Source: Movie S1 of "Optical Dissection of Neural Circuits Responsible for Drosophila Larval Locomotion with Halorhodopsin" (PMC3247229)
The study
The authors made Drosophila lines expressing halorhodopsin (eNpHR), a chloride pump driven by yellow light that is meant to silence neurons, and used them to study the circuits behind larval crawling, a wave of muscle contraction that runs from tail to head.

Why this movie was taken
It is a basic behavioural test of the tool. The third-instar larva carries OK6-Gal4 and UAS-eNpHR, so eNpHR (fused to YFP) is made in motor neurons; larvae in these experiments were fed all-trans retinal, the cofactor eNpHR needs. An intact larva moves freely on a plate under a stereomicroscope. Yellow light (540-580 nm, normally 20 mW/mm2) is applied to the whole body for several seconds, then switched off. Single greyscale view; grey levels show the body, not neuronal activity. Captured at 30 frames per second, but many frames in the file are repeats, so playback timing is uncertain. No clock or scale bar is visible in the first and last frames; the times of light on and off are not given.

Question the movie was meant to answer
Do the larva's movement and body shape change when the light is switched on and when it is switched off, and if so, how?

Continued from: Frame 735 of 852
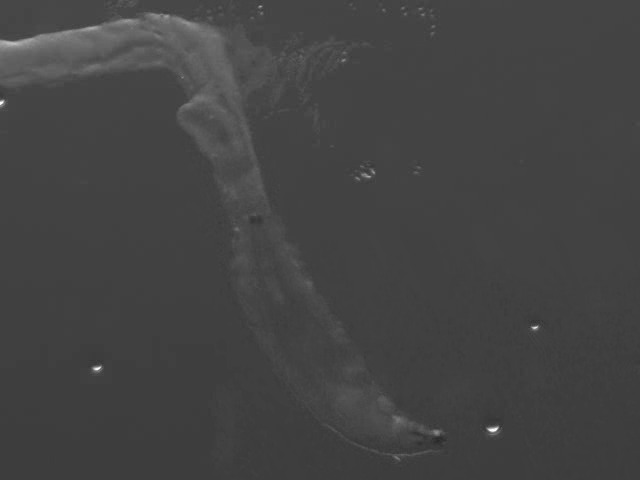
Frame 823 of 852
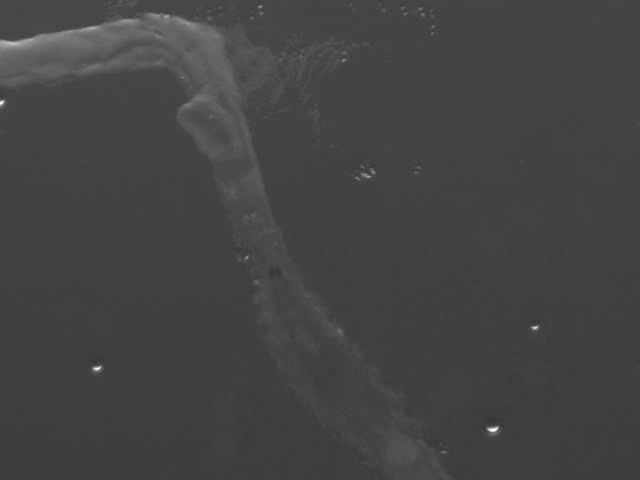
The larva crawls on and eases out of its turn, then pauses before stepping again, so its motor neurons sustain the stride rhythm with a gap while the left-right bias fades. At first the tail moves only slightly, and bright folds gather on the inner side of the bend behind the mouth hooks. The tail then advances faster as the front swings back toward the trunk's line, probably because inner anterior muscles relax or their opposite partners contract. After a short hold the tail makes a second, smaller advance. The trunk then stays still for about 20 frames, nearly the length of a stride, while the front extends past the edge of view. At the very end the tail begins to move again.

Along the inner margin the body wall shortens in sequence, near the tail and then progressively toward the head, once behind the front folds and again after the larger tail advance. This is the contraction wave passing through the posterior and middle segments, so segmental timing persists while the larva turns. The brief pause in darkness could be an ordinary gap between waves.

The head passes out of view, so its anchoring and total body length can no longer be judged. The pale internal patch ends farther headward, consistent with continued progress. Recovery thus persists apart from that pause, though the movie still cannot separate eNpHR silencing from a reversible light response.

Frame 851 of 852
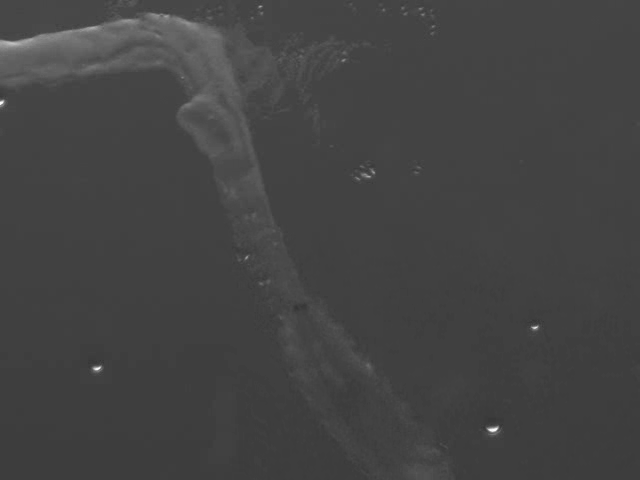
The larva is still striding as the movie closes, so its motor neurons keep delivering rhythmic drive along the body. The tail finishes one quick advance, then almost stops, with only a slight backward slip. During the hold the wave passes forward: wall segments shorten first near the tail, and bulges then brighten and crowd along the inner side farther toward the head. The tail moves forward again, slowly and then faster, and leaves more track uncovered, which marks the next stride beginning as the wave reaches the front. The pale internal patch slips back a little during the hold and then ends farther headward, as gut carried by the tail's push would.

Some folds along the curve keep their places and are probably segment borders crowded by the bend, but the brightening that moves from one to the next is the wave.

The movie ends mid-stride with the head out of view. Overall, it shows crawling, immobility in light, a strong two-ended contraction at light-off, and gradual return of coordinated crawling. This fits reversible motor neuron silencing with rebound, but without a control larva it does not prove that eNpHR caused it.

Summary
The larva's body is a fluid-filled tube. Motor neurons relay central rhythms to segmental muscles, which press on the hemolymph and move the animal. Times are nominal file times (30 frames per second, title card before frame 151); pre-light and recovered strides of about 25-36 frames are near the 1.07 s reported for third-instar larvae (PMC9199175), so playback is probably close to real time. At first the larva crawled (151-193, 5-6.4 s): the tail and gut advanced, then a wave ran along the body wall to the head. It bent its head aside (by 211) with another wave near mid-body. Light came on near 213 (7.1 s). The front lengthened and partly straightened, the trunk narrowed, and by about 231 the larva was still, remaining so until light-off near 363 (12.1 s). Within a few frames both ends pulled inward, shortening the body by about a quarter by 369 and a third by 377. It stayed short through 457 (15.2 s), probing sideways, then lengthened from the front by 545 (18.2 s). Tail-led stepping re-formed near 609 (20.3 s), with waves again running tail to head, and continued to the end (851, 28.4 s) with one short pause. This fits eNpHR cutting motor neuron output, then motor drive rebounding before rhythm recovered.

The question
Yes, movement and shape both changed. At light-on the body became almost a tenth longer, partly by unbending, and the trunk about 7% narrower (213-231); crawling stopped for the rest of the light period, about 5 s (291, 357). At light-off the larva shortened strongly from both ends (363-377), stayed contracted (457), relengthened (545) and resumed crawling (609-703).

The movie answers the behavioural question clearly for immobility and light-off shortening. The shape change at light-on is consistent with muscle relaxation but less conclusive, because the head was already turning and the larva later became as long in darkness (near 605). It does not show that eNpHR was the cause: one larva, no retinal-free or non-expressing control, and no neuronal recording.

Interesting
First, muscle drive returned long before crawling did. Contraction came within frames of darkness, but stepping re-formed only near 609, about 8 s later. The order is clear; its cause is not. Sustained motor firing, altered chloride balance, sensory feedback or startle could each delay the rhythm. Motor neuron and muscle recordings across light-off, with retinal-free controls, would help separate them.

Second, the contraction ended from the front: the head reached out while the tail held (457-545). Anterior motor neurons may recover first, or steering circuits may override the contraction before the stride generator does. I am moderately sure of the order, from one larva. Segmental muscle calcium imaging in several larvae could test it.

Third, the immobile larva kept a curved front and firm trunk (231-357). Another larva of this genotype (Movie S2) also kept a strongly bent front while still, and moved again before its light went off. Hemolymph pressure and cuticle may hold such a shape in slack muscle, or some tone may survive silencing. I am unsure which. Muscle recording or force measurement at graded light intensities, compared with complete synaptic block, would tell.

